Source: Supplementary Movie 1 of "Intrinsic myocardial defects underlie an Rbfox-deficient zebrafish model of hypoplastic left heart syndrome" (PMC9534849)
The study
The authors use CRISPR-Cas9 to make zebrafish lacking two RNA-binding proteins, Rbfox1l and Rbfox2, which are orthologs of human RBFOX2, a gene linked to hypoplastic left heart syndrome. They compare heart structure and function in these double mutants and in control embryos.

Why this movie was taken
It is the control recording for the measurements of heart function at 72 hours post-fertilization. A live control embryo carrying Tg(myl7:GFP), which marks heart muscle cells (cardiomyocytes), was anaesthetised in Tricaine, held in low-melt agarose and filmed on a compound microscope. The single greyscale view appears to combine brightfield with the GFP signal, so the bright white area is the GFP-labelled heart. The methods give 15 s of recording for such movies, but the length and frame interval of this file are not stated. No clock or scale bar is printed. Still frames from such movies were used to measure the areas of the ventricle and atrium, which are not labelled here. A companion movie shows a double mutant.

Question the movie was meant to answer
How does the GFP-labelled heart move, and how does its visible area change over time, in a control embryo at this stage?

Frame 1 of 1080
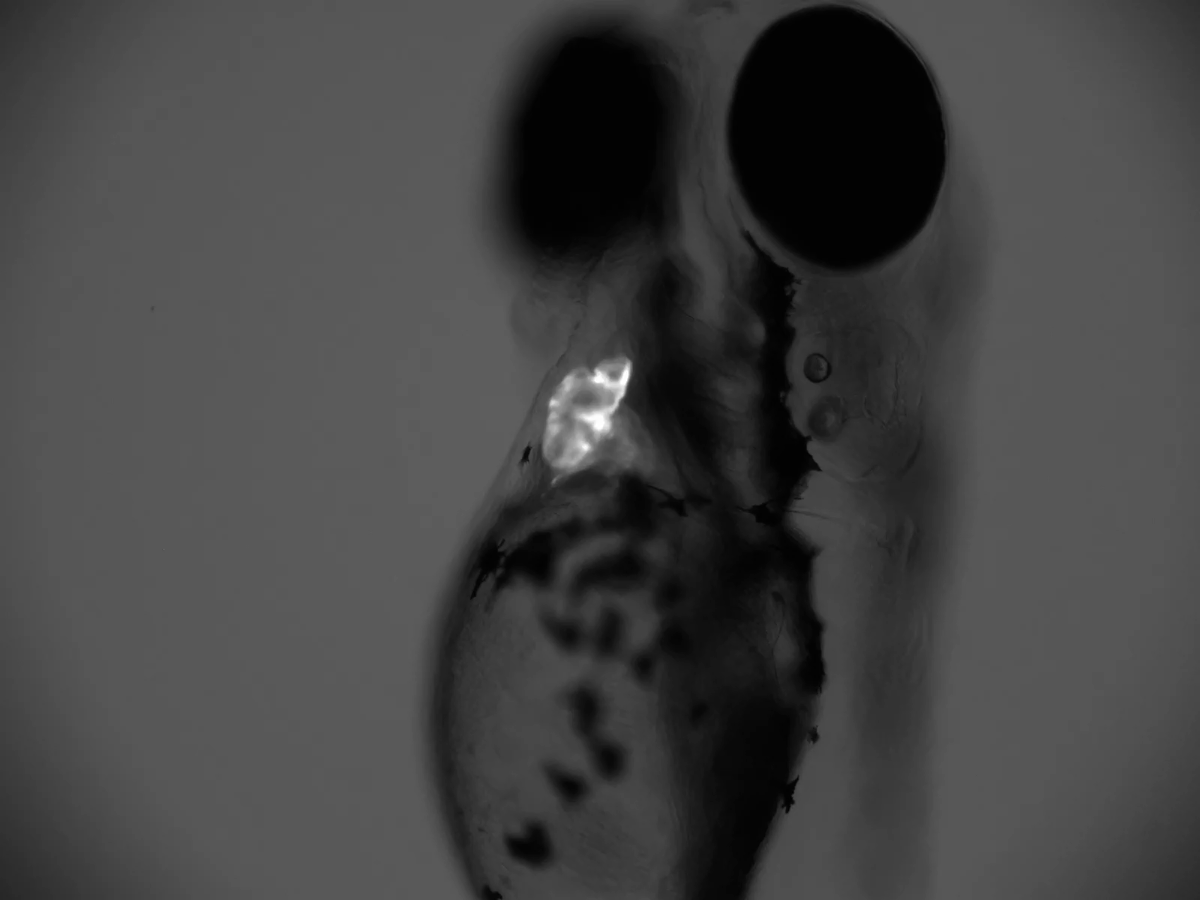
The heart of this 72-hour zebrafish embryo is a two-chambered, looped pump lying between the head and the yolk. At this stage, blood normally enters the thin-walled atrium from the yolk side, crosses the atrioventricular canal into the thicker ventricle, and leaves toward the gills through the outflow tract. Pacemaker cells at the inflow start each beat; calcium release then drives actin-myosin sliding in the sarcomeres, first in the atrium and, after a delay at the canal, in the ventricle. Rbfox proteins regulate RNA splicing, so their loss could alter this contractile machinery; this control shows the beat with them present.

Here myl7:GFP marks a compact, folded myocardium, with strong signal along its walls and in patches around darker interiors that are probably blood-filled lumens. The end tapering toward the head probably leads to the outflow, and the larger body is probably mostly ventricle. The fainter tissue beside it, toward the back and yolk, may be atrium, but overlap leaves the chamber boundary uncertain. The heart sits snugly in its cavity, with no obvious pericardial swelling. One frame cannot reveal whether the muscle is contracting or relaxing, and Tricaine may slow its rhythm, so this outline is the reference for later changes in area.

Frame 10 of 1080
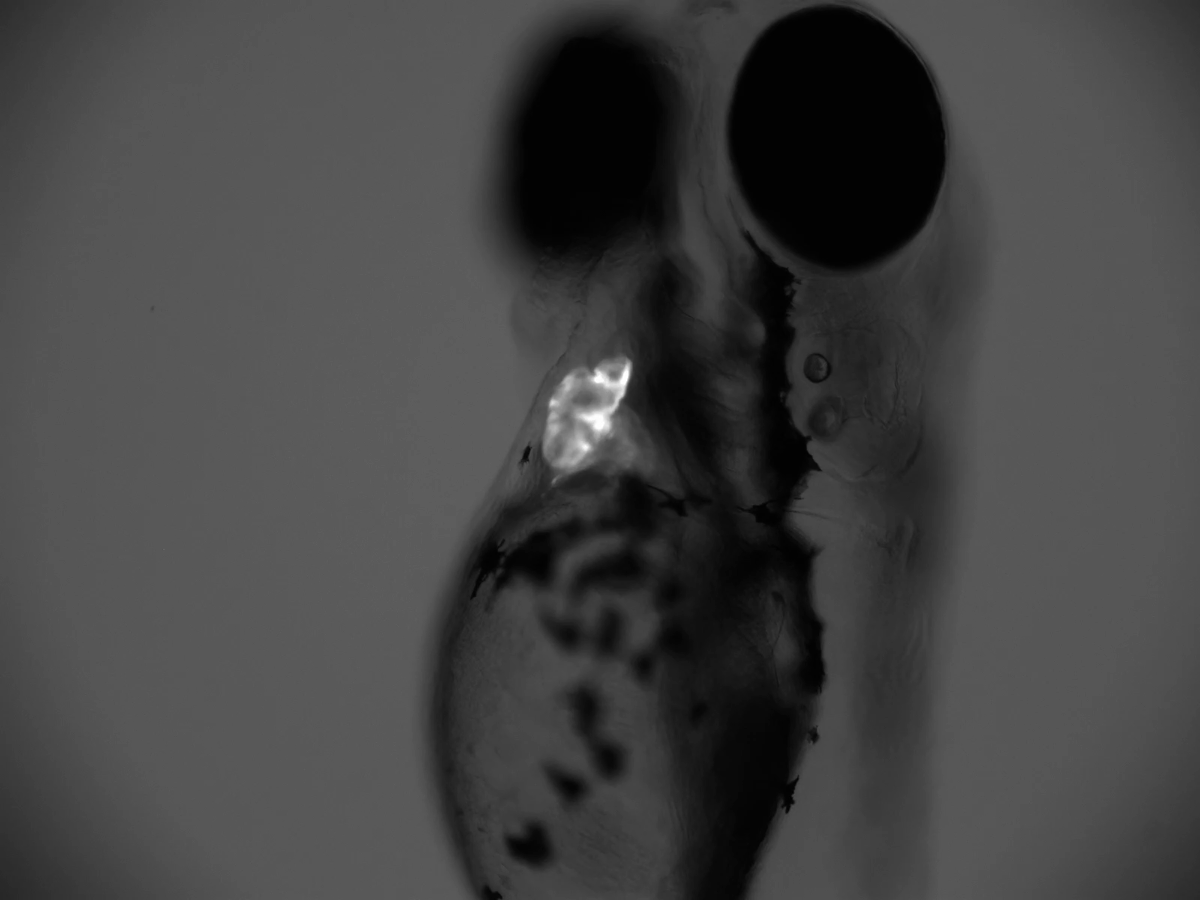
The beat cannot be followed yet, because these nine frames show the heart at a single instant. The file holds each camera image for about 13 frames, so the unchanged outline of the myl7:GFP-marked walls, the darker probable lumens and the faint possible atrium says nothing about whether the muscle was moving.

If the file spans the 15 s given in the methods, its 83 separate images are about 0.18 s apart. Hearts of this age beat about 2.9 times per second without anaesthetic (PMC13262856), and Tricaine may slow that, so a large part of a beat can pass unseen between one image and the next. The stillness is therefore not evidence of arrest, a pause or a relaxed or contracted state. It also means that the order of events within a beat must be pieced together from many beats, and that any sudden jump in shape may reflect a gradual movement seen only before and after.

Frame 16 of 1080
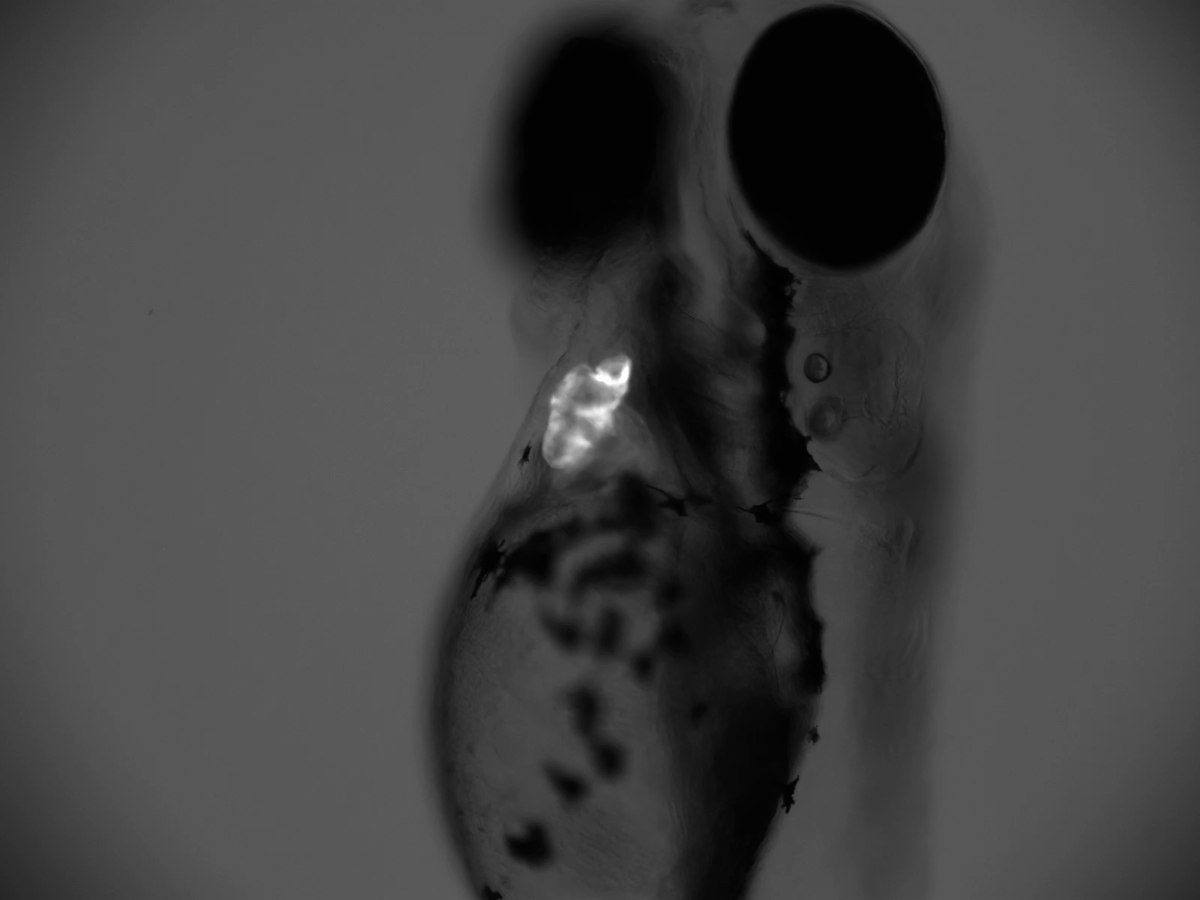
The heart has moved on to a state in which the ventricle is slightly smaller and the atrium fuller. The ventricle's area falls by nearly a tenth, mainly along its atrial-facing side, while its belly-side edge hardly moves. The myl7:GFP pattern within its walls also rearranges, with the strong patch facing the atrium dimming and spreading. The fainter tissue toward the back and yolk loses its patchy texture and shows a smooth, rounded outer edge, and a thin GFP-marked strand at the yolk-side tip drops out of view.

This fits the end of a ventricular contraction while the atrium refills: cross-bridges in the ventricle would have done most of their shortening, as thin atrial muscle stretches around incoming blood and its signal is diluted. The rounded edge strengthens the case that the fainter tissue is atrium. The small ring at the head end, probably near the outflow, becomes flatter with a thicker lower rim, so the outflow may be narrowing too, though no blood flow can be seen. Only one new image separates the two views, so rotation or movement through focus could mimic part of this.

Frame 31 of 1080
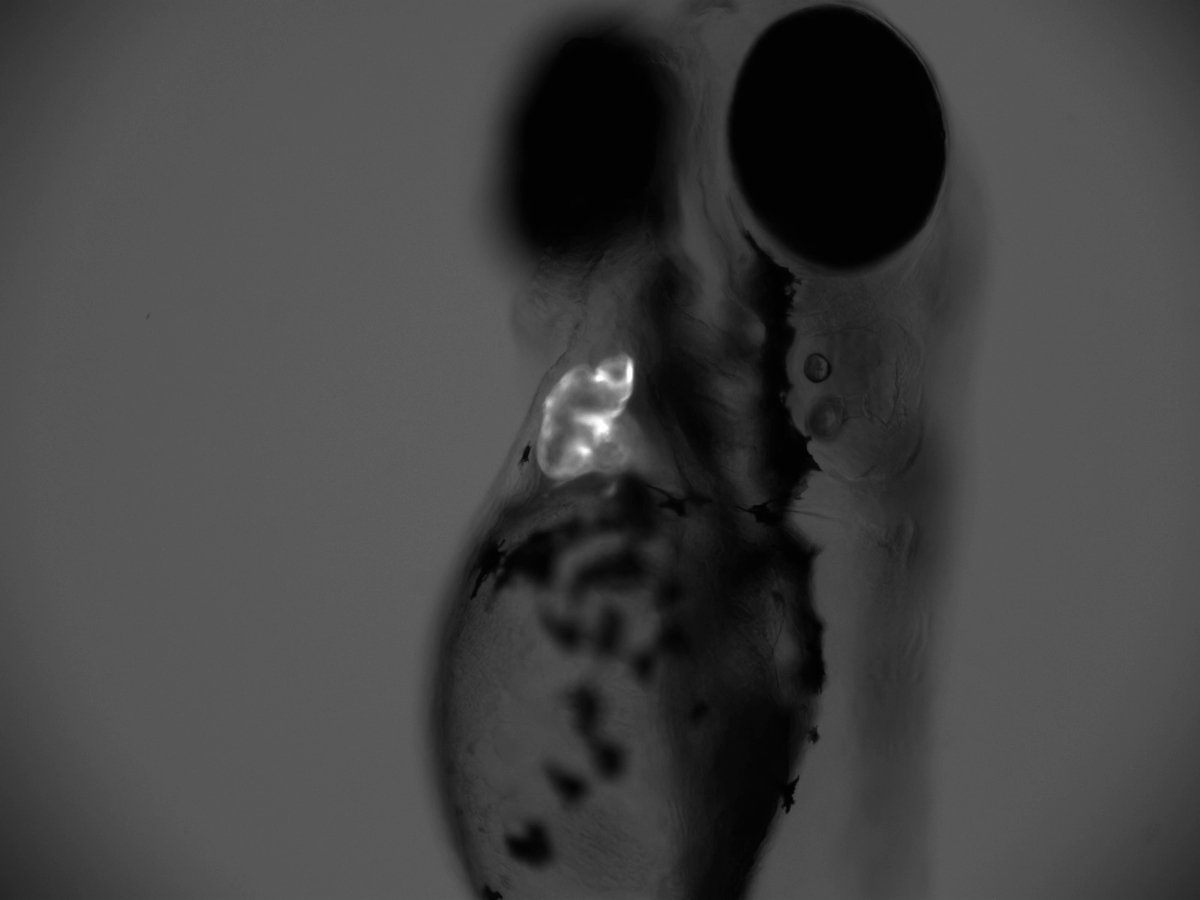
The ventricle has refilled and the atrium has emptied, the reverse of their states in the previous note. The probable ventricle swells toward the belly wall and yolk, its myl7:GFP-marked outer wall becomes a thinner rim, and the dark lumens inside it widen. Beside it, the broad, smooth atrial edge collapses into a small, patchy knot of muscle against the ventricle, and the thin strand near the yolk reappears. A second small GFP-marked patch shows deeper, at the yolk side toward the back, probably muscle at the inflow end of the atrium. Opposite changes in neighbouring chambers are hard to explain by focus or rotation alone, so they support a real atrioventricular cycle.

Atrial cross-bridges have probably shortened the thin wall and pushed blood through the canal, while ventricular myocytes, their calcium pumped back into stores, relax and are stretched. All of this falls between two successive camera images, so its speed cannot be read here. The opening view, with its smaller, denser ventricle and patchy, partly filled atrium, was not this filled state.

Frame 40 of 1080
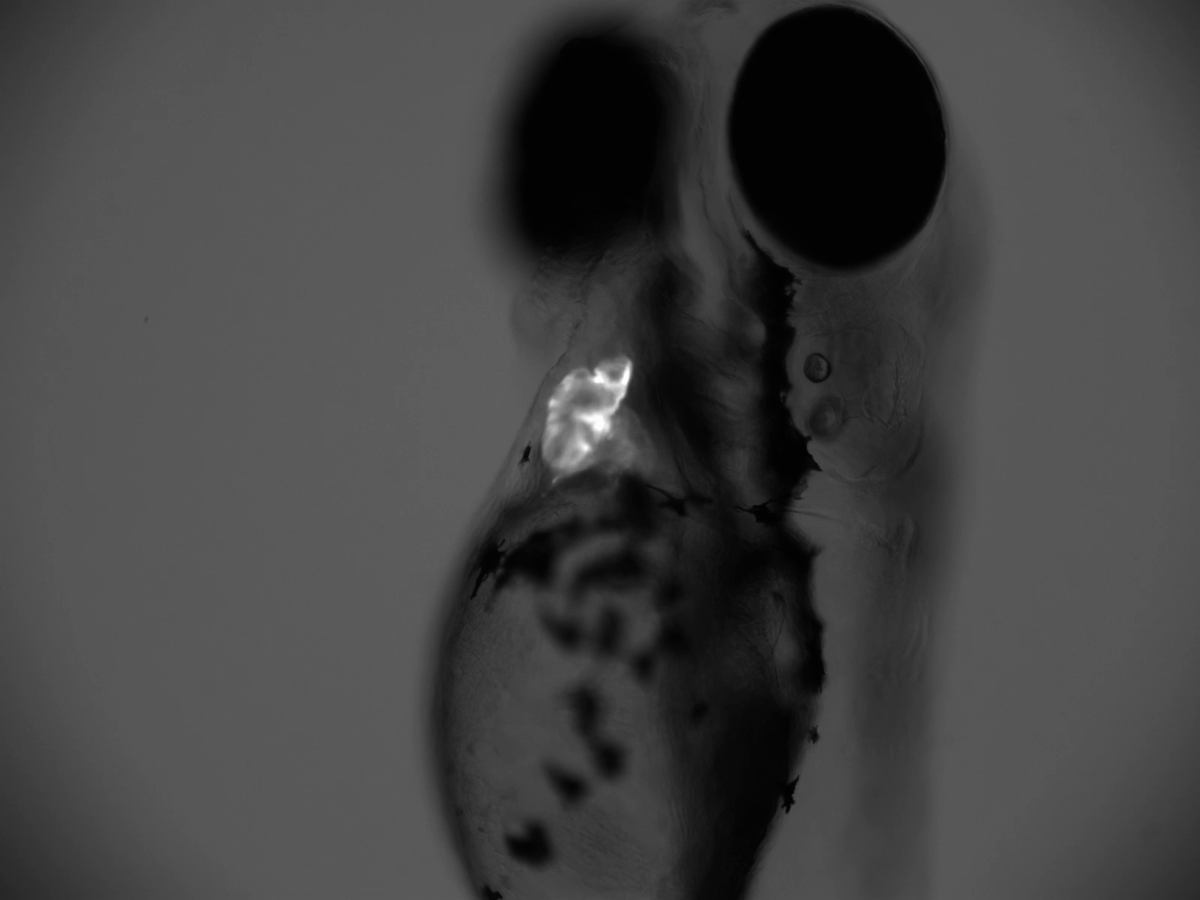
The ventricle is contracting again while the atrium refills, so the pump has entered a second ventricular contraction. The ventricular wall pulls in from the belly wall and the yolk, its outer rim thickens, and the dark lumens narrow. The myl7:GFP signal strengthens across the yolk-side half, as expected when shortening cardiomyocytes crowd more muscle into less area. Bands crossing the interior are probably wall folds or early trabeculae pressed together. The outflow end moves about half as far as the yolk-side tip, so the shortening mainly brings the yolk-side wall toward it, probably driving blood that way.

The atrial knot loosens into a broader, fainter sheet toward the back, consistent with relaxed, thin muscle stretched by returning blood. A short strand now shows at the ventricle's yolk-side tip, perhaps wall or attachment tissue exposed as the chamber withdraws.

This view almost matches the opening one, three images and about 40 frames earlier, which supports a regular alternating beat. If the file spans 15 s, that is roughly 1.8 beats per second, although three images per beat make this provisional.

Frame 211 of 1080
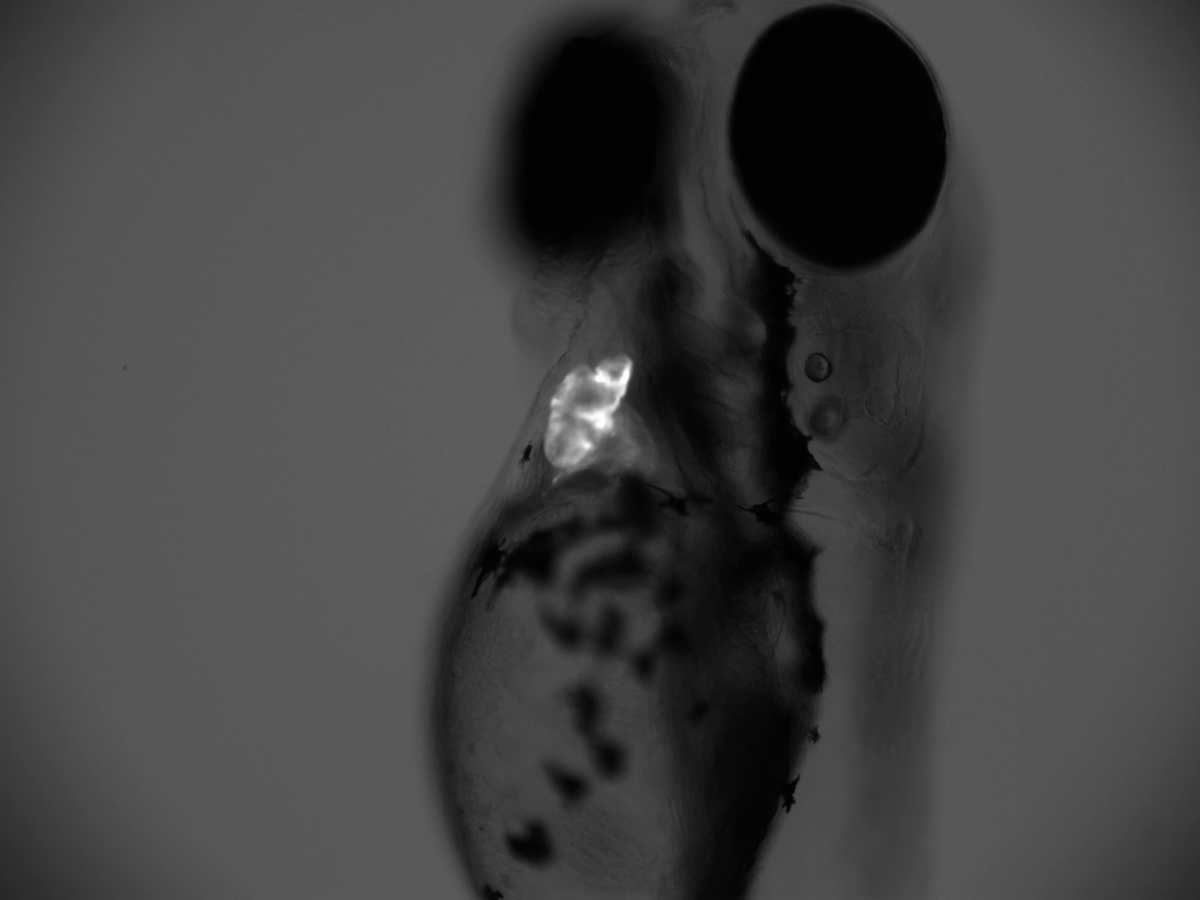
The heart is still running the same alternating pump many beats later, with no lasting change in chamber shape, seating or myl7:GFP pattern. It is now further into ventricular contraction than at the previous view: the ventricle has drawn in from the belly and yolk sides, with compressed lumens, while the atrium has begun to show a rounded outer edge but is still patchy inside, so it is only partly refilled.

In the preceding images, the ventricle was small while the atrium was full, then large with the atrium shrunk into its knot, and then contracting. This order fits atrial emptying driving ventricular filling, with the canal delay holding back ventricular calcium release until filling is nearly done. With about three images per beat, the order rests partly on this physiological logic, and how long each state lasts cannot be read from one beat.

Five beats since the opening view average about 41 frames. If the file spans 15 s, the rate is nearer 1.75 per second, perhaps slowed by Tricaine or temperature.

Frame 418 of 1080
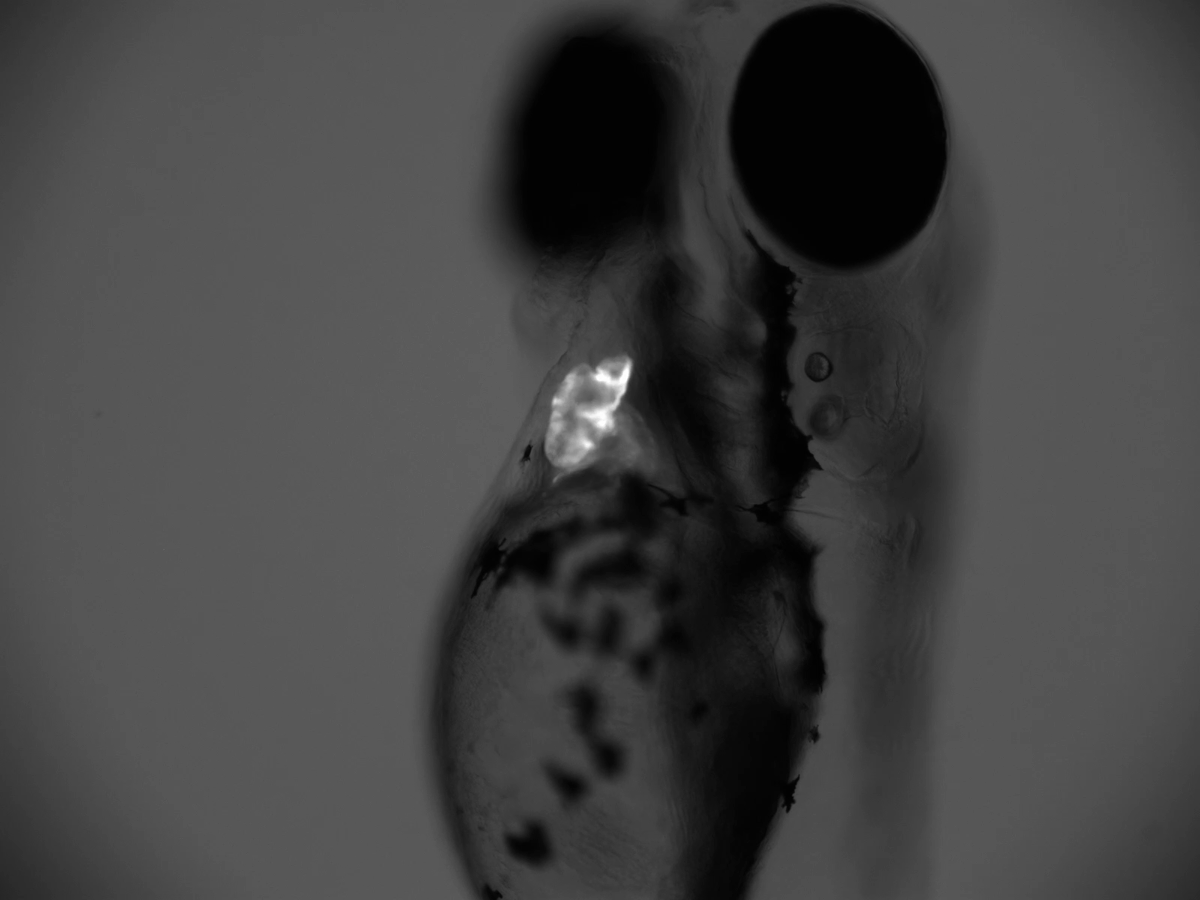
The heart returns to almost the same contracted state after several more beats, with no sign of fatigue, dilation or loss of coordination. As before, the ventricle is small and crowded with myl7:GFP-marked muscle, and the atrium bulges toward the back, its outer edge a little clearer. The ventricle's borders and interior bands nearly match, and the outflow ring is slightly narrower, so its cardiomyocytes are probably repeating similar cycles of calcium release, shortening and recovery. The dark lumen toward the outflow remains visible even now, suggesting that some blood stays behind, though a single projection cannot give volume.

In the latest beat, one image catches the ventricle enlarging as the atrium shrinks. The next shows muscle already crowding near the atrium while the yolk-side tip is still extended, and the tip has drawn in only now, as the atrium refills. Curved lines in the full atrium are probably its thin walls seen through one another.

Five beats since the previous view again average about 41 frames, so the heart shows no slowing.

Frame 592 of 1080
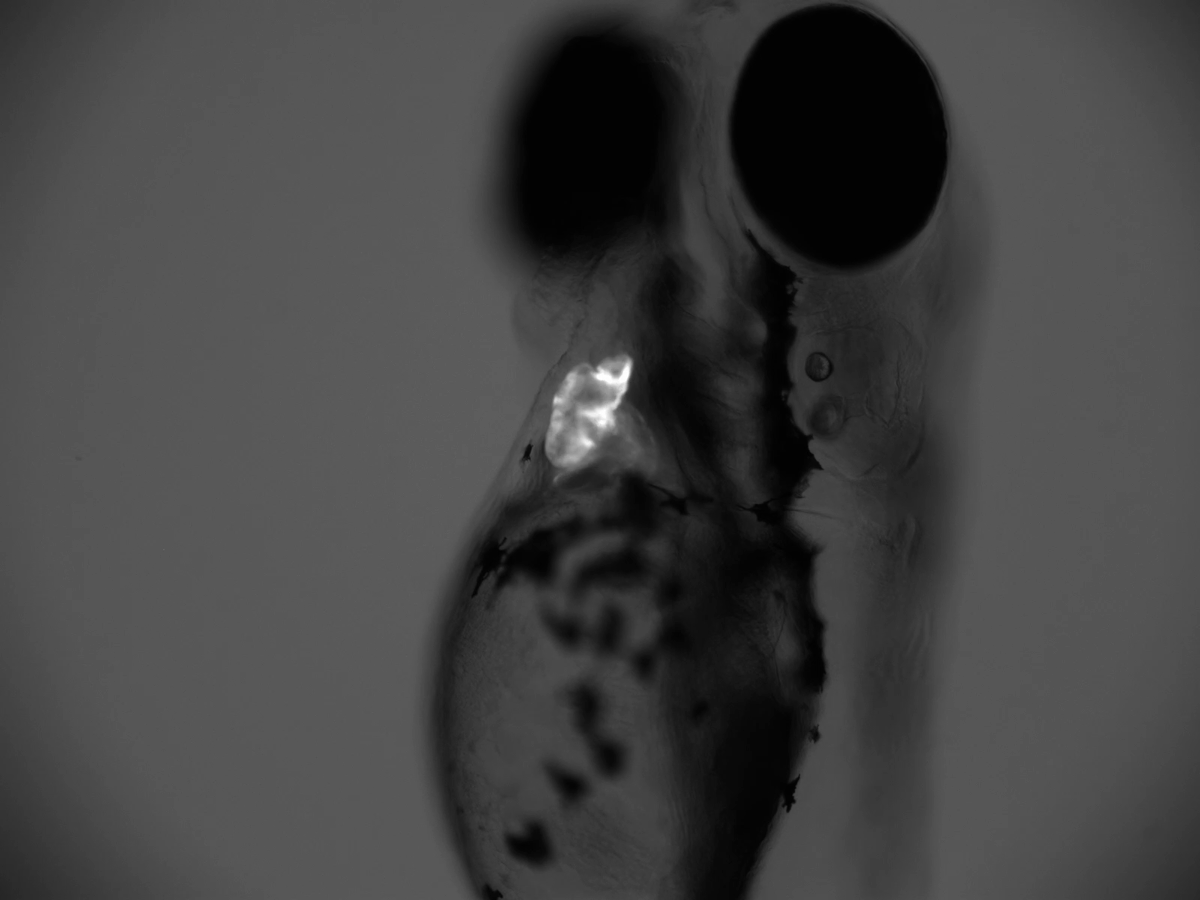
The heart keeps its rhythm and structure after several more beats. The ventricle returns to nearly the same small outline, with matching myl7:GFP-marked bands. The atrium again bulges toward the back, its outer wall more distinct and fuller, and the outflow ring is flatter, so this is a later phase of the beat rather than a lasting change.

In the latest beat, the ventricle was large with the atrium collapsed into its knot, then shrank, and is small again as the atrium finishes filling. Its myocytes may already be clearing calcium and relaxing even though the chamber stays small, because without much inflow it would not expand. Work on other zebrafish larvae likewise shows filling driven mostly by atrial contraction, with little widening of the ventricle until the atrium contracts (PMC8771564).

Four beats here would average about 43 frames, but the later phase accounts for the extra time: at the earlier pace of about 41 frames per beat, slightly more than four beats have passed. This gives no evidence of slowing.

